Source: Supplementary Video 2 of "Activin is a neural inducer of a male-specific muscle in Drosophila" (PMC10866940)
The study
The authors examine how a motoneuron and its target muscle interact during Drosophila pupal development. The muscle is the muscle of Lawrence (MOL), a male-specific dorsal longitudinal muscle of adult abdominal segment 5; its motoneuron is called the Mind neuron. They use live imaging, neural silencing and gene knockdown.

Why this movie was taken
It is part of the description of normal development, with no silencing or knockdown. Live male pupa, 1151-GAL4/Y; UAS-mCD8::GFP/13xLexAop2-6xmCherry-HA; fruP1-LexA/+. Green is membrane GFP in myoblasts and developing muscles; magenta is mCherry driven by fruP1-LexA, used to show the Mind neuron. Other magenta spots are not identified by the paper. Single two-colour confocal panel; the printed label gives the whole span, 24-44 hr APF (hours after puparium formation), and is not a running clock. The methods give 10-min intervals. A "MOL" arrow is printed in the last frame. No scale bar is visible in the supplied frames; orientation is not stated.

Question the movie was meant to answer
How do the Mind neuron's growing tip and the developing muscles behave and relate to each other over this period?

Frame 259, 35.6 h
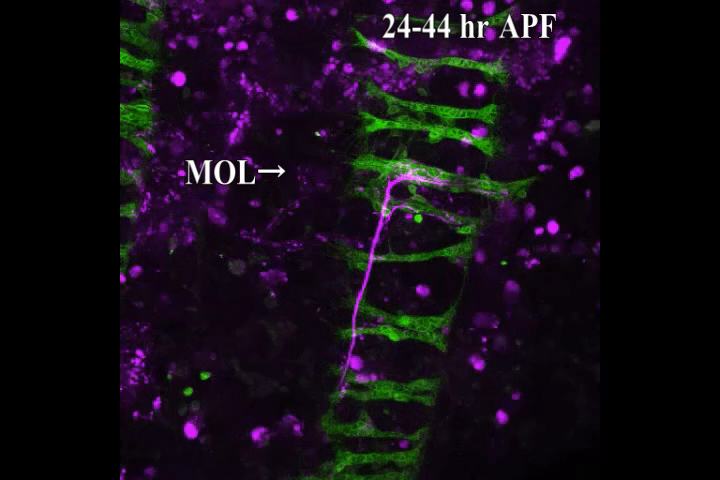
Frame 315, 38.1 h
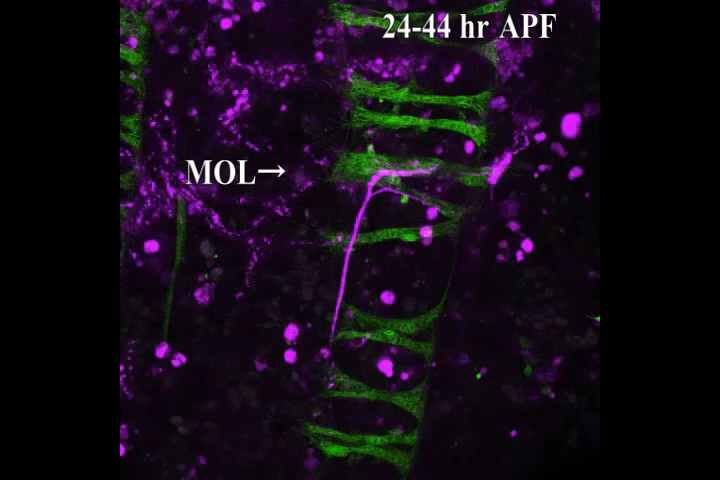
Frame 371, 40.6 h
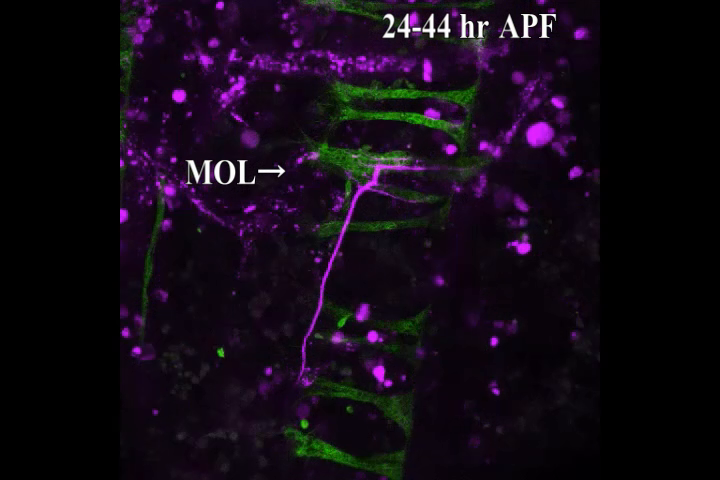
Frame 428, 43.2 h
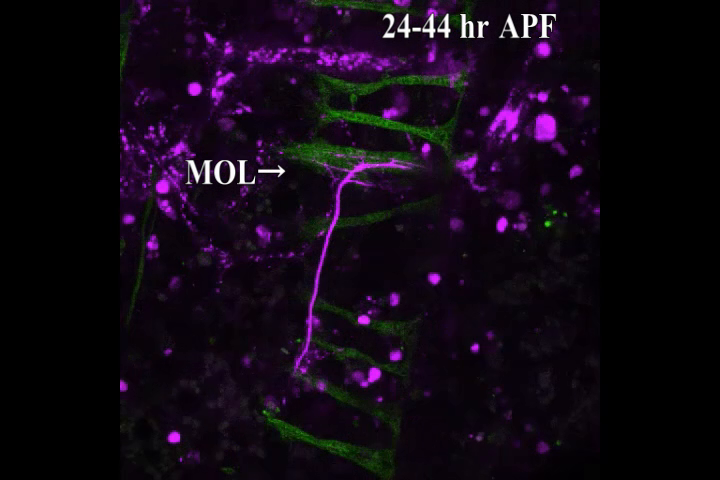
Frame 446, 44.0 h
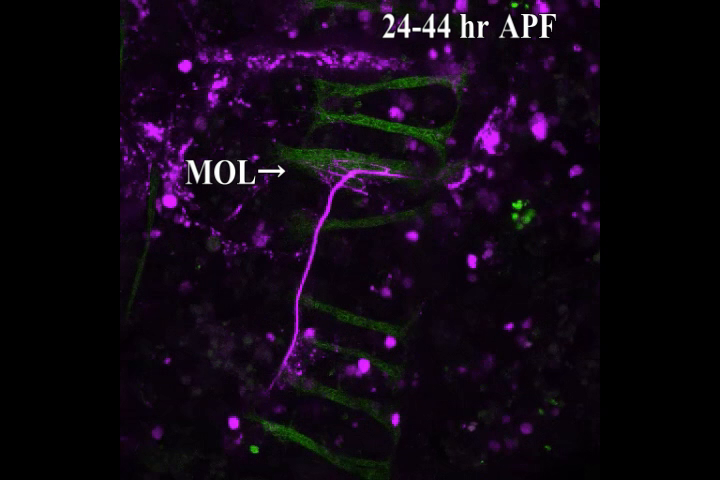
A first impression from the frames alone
A formed, nerve-contacted bundle abruptly loses its distal half and then disappears. Seen: the slender bundle reaches the common far edge at 40.5-40.6 h. By 41.1 h its distal part is gone and only a short nerve branch near the MOL remains. It does not return by 44 h, while the next bundle behind persists. The notes time the loss to 40.8-41.0 h. Inference: a muscle that shares the MOL's motoneuron may detach and recoil, then fuse into the MOL or die. This could be a late competition step that leaves one muscle as the target. Caveat: the next bundle also shows a brief dim gap at 41.7 h, so shading happens in this region, but that bundle recovers and this one does not.

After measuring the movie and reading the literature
A thin nerve-contacted muscle suddenly loses its far half
In one normal male fly pupa, the visible far half of a thin developing muscle that shared a nerve with the large male-specific muscle disappeared between two pictures taken ten minutes apart and was not seen again in the three hours that followed.

This rests on one event in one animal, and the raw z-slices that would settle it are not available. What is seen is loss of visible signal; its cause is inferred.

The muscle of Lawrence (MOL) forms beside ordinary abdominal muscles, and its motoneuron, Mind, touches several before settling. Here the slender bundle just lateral to the MOL has its own Mind branch from about 31 h. By eye, its anterior end then comes to lie at the MOL base, so that it runs obliquely to the shared posterior edge.

At 40.8 h (frame 375) it reaches that edge. In the next true image, 41.0 h (frame 379), its distal half is gone. Mid-path green falls from 2729 to 206 and is 0-33 in 7 of 7 later images; the Mind branch shortens in the same step, while the MOL, next bundle and background change little. There is no splice. The observation stands, with corrections: a proximal stump fades slowly and a nerve stump remains at 44 h.

The best explanation, about 0.7, is a real posterior detachment or tear. Myotubes of this age are under tension and recoil when cut. Several results go against it or limit it. Green was not conserved in the stump, as whole-fibre recoil would predict; red was inconclusive. A very faint strand may remain at 379. The next bundle dims from about 30 min later, and a dark zone hides distal MOL. Movie S3 has one similar loss, but that bundle looks long again later. Movie S1 shows none, but its nerve is unlabelled. Concealment therefore keeps about one chance in four.

The paper reports that off-target Mind branches retract, citing this movie, but no muscle loss in normal males in the text read. Fig. S1 ends at 40 h with bundle and branch both present. Abrupt fragmentation of two Mind-contacted myotubes is reported under silencing, at similar ages and speed. What is left as new is one similar-looking loss without silencing. One case does not challenge the silencing result; it says only that normal males should be counted for such losses.

The first reader's competition idea is not excluded but has no positive support: order is unresolved, the branch is not fully withdrawn, and there is no clear repeat. Fusion of the stump into the MOL and death are untested. Raw z-stacks around 40.5-41.5 h, and counts of this bundle in normal males and females, would decide.

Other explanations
1. Shading, or the distal half leaving the imaged depth (about 0.25). For: the distal MOL has a dark zone; the next bundle dims from frame 390; the S3 lateral bundle loses its distal part at frames 399-408 but looks long again later. Against: neighbours and background steady at 375-379, no return in 3 h. A local depth change affecting both labels of one bundle would pass these controls.
Mechanism or fate if the loss is real (these overlap and are untested):
2. Programmed fragmentation as in Fig. 4K-Q (about 0.2). For: same age and speed. Against: no clear green fragments at 379 or later.
3. Proximal part absorbed into the MOL (about 0.2). For: its anterior end lies at the MOL base. Against: no transfer of label shown.
4. Competition removing a second Mind target (about 0.1). For: it had a Mind branch until the end. Against: order cannot be resolved, the nerve stump persists, no clear repeat.
5. Imaging damage or individual variation: cannot be excluded with 1 animal.
6. Splice or global bleaching: excluded at this step.

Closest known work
Nearest: PMC10866940 (source, opened). Same: off-target Mind branches withdraw; Mind-contacted myotubes fail within 10-20 min at this age under silencing. Left as new: one abrupt visible loss in one unsilenced male.
PMC5399620 (opened at passages): tension and laser-cut recoil in normal abdominal myotubes at 36-40 h. Differs: no spontaneous break in the passages read.
PMC4095857 (opened at passages): perdido/kon-tiki knockdown makes abdominal muscles detach and misorient. Differs: mutant condition.
PMC3390346 (abstract in search only): larval motor neuron retraction at metamorphosis. Differs: other neurons.
Six searches found no report of normal loss of a Mind-contacted neighbour of the MOL. Older MOL papers were not found in the searches and not read.

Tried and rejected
Splice or repeated frames (excluded). Global dimming (excluded at this step). Recoil by label conservation: green failed, red inconclusive. Repeat in S1 (none seen, weak test) and S3 (ambiguous). Complete disappearance of the nerve branch: rejected, a stump remains at 44 h.

